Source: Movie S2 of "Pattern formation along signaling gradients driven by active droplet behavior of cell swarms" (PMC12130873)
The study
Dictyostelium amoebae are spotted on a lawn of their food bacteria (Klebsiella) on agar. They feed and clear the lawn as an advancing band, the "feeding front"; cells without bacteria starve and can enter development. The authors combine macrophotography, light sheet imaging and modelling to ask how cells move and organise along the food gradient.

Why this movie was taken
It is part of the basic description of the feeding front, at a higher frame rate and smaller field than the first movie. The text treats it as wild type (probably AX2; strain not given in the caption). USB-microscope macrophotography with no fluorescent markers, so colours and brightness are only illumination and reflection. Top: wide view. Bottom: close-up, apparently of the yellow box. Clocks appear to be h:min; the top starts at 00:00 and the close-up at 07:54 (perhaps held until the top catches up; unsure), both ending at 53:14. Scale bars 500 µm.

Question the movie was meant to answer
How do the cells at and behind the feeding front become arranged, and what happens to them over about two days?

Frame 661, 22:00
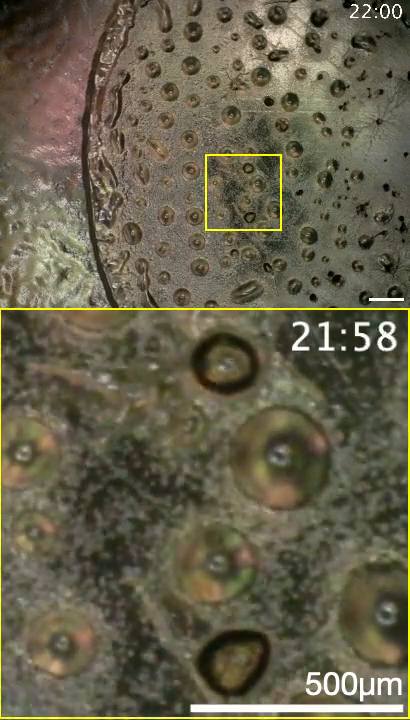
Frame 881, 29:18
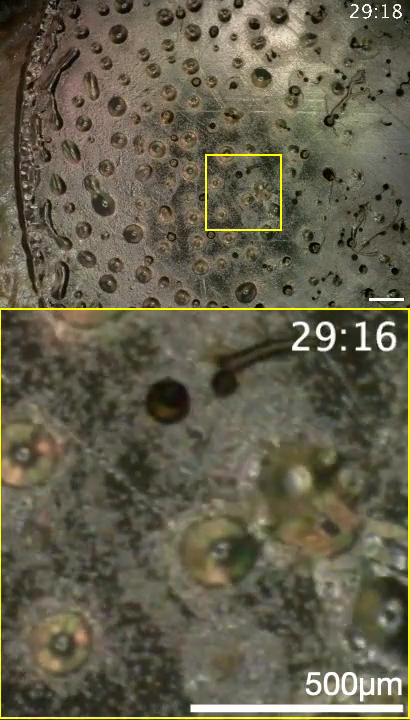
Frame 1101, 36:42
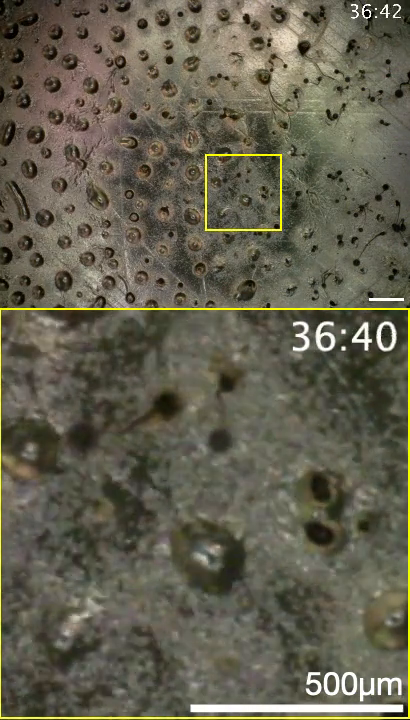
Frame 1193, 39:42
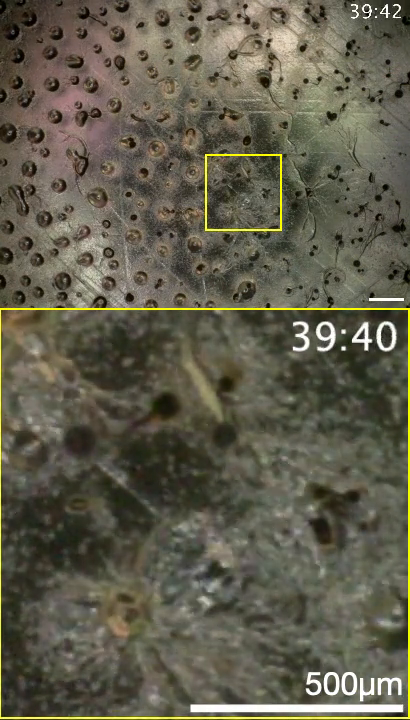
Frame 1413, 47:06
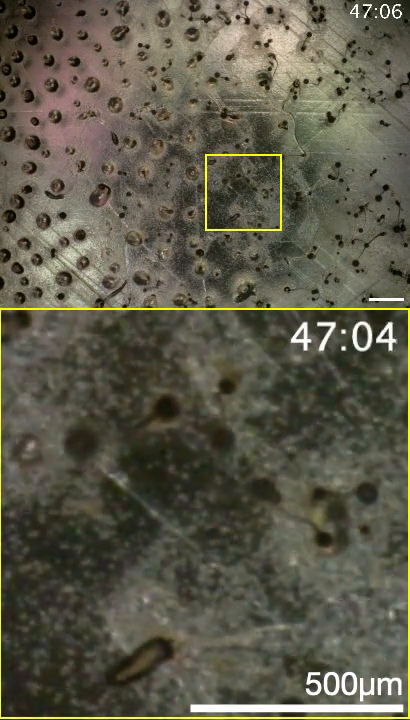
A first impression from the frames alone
A waisted cell group re-fuses into one mound instead of pinching in two. Seen: around 24:54 a shed group is a tadpole with a large head and a long tail. By 28:12-29:54 it is a dumbbell with a clear waist. From 31:30 the waist thickens; the group is a teardrop at 34:54 and an almost round single mound by 39:42-41:30. The close-up dumbbell (11:34-15:40) had a similar shape but pinched into two mounds that stayed separate. Known: in a connected liquid, surface tension can drain the smaller lobe into the larger or break the neck, depending on neck geometry and substrate pinning. Inference: either this group's smaller lobe and wider neck favoured drainage, or its cells became more cohesive or contractile with time, making late re-fusion a sign of a change in state before development. The notes describe only the splitting outcome.

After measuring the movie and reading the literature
Some pinched cell clumps close up again
Of nine hand-picked waisted clumps of amoebae behind the feeding front, five became one mound and four split; the one first noticed is a poor example of fusion, because it lost more than half its area and a stream to a neighbour formed at its tip, and nothing measured here explains which clumps close.

Tests missing first: whether the small lobe's cells entered the head needs volumes or labelled cells, and what decides closing versus splitting needs unbiased outlines of every clump. Neither was done. One simple predictor, length over width, came out against.

As Dictyostelium eat across a bacterial lawn, the front drops dense clumps. The first reader saw one become a dumbbell and then a single mound, and suggested droplet geometry or a late change in the cells.

The sequence of shapes is real: dumbbell at frames 850-901, teardrop by 1060, near-round mound by 1195, without drift or repeated frames. The waist goes from about 100-124 to 156-166 um by hand outline, a change of a few pixels; on a fixed line the widening is clear only from about frame 1000.

Calling this re-fusion goes further than the pixels allow. The head does not widen, its area falls while the lobe's area also falls, and total area drops from 156,500 to 70,000 um2. The tail tip stays almost still until about frame 1080, then retreats as an aggregate forms beside it and a stream joins them. Against pure loss, the waist widened before that aggregate appeared, and a control mound shrinks as well. Shortening followed by cell loss is slightly favoured over loss alone; this is inference.

Closing is not rare in this movie. Of nine waisted groups picked by eye, five lost their waist and four split. Group B is the cleanest, from two beads on a thin neck to one round mound. Group D closed at about 2-7 hours and group E split at about 31 hours, so a late change of state is not required. In acaA- cells, three groups closed and at least three split, so this cAMP source is not required either; that is a different colony and cohesion was not measured. In Movie S7 the one waisted pair followed did neither.

My first draft proposed that shape predicts fate. It does not hold: H split at about 2.6, and the close-up group, read once waisted, is about 2.1-2.3 and split. I withdraw it.

The paper describes pinching off, rounding and droplet behaviour, and its supplement shows this movie's close-up clump becoming two. Closing is not mentioned in what I read; Figs 2, 3, 5 and S3 were not viewed. Neck closure of cell aggregates as drops is known.

Conclusion: an expected, fairly common droplet-like outcome, poorly exemplified by the clump first chosen. What remains new is the small count.

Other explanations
(1) The small lobe was mainly lost by dispersal or streaming, with no real merging (about 40% for the target). For: no transfer to the head measured, area loss, coincidence of tip retraction with aggregate and stream. Against: widening began before the aggregate; does not account for B and G; one control mound shrinks too.
(2) Late change of cell state before development as a requirement (about 5%). Against: D closed early, clock about 2-7 h; E split late, about 31 h; acaA- clumps close without this cAMP source. Caveat: acaA- clumps are other clumps in another colony, and cohesion was not measured.
(3) Neck or length geometry decides fate: not supported. See tried_and_rejected.
(4) Reflection or drift artefact (<2%): silhouette changes, no drift.

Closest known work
PMC12130873 (source, opened): same clumps, rounding, surface tension, splitting in two; differs in not describing closure. PMC7387529 (opened in passages): cell spheroid pairs fuse with neck widening analysed as viscous drops, and shrinkage spoils the fit; differs in being mammalian and brought into contact. Left as new: only the description that 5 of 9 waisted clumps in this movie lost their waist while 4 split. PMC12654066 (not opened, abstract only): pinch-off versus coalescence in connected copper films. Five searches gave no other paper on clumps behind the feeding front.

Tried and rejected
Length/width as predictor of fate: my first draft gave closers 2.1-2.6 and splitters A, C, E 2.8-4.5 (rough readings). It fails: H split at about 2.6, and A's 2.8-3.0 was read before it had a waist; read from the brief's 13:16 still, at the waisted stage, A is about 2.1-2.3 and still split. The stage of measurement differed between groups and outcomes were known, so the rule is withdrawn. Colour segmentation of the target failed. The automatic waist finder has no meaning after frame 1000. Census crop 'A' in checks missed the close-up group; its splitting rests on the brief's frames and a check. A late state change was rejected as a requirement. Not run: blind outlines, neck-width plots for all groups, light-sheet volumes in Movie S3, wild-type half of Movie S1 in close-up.

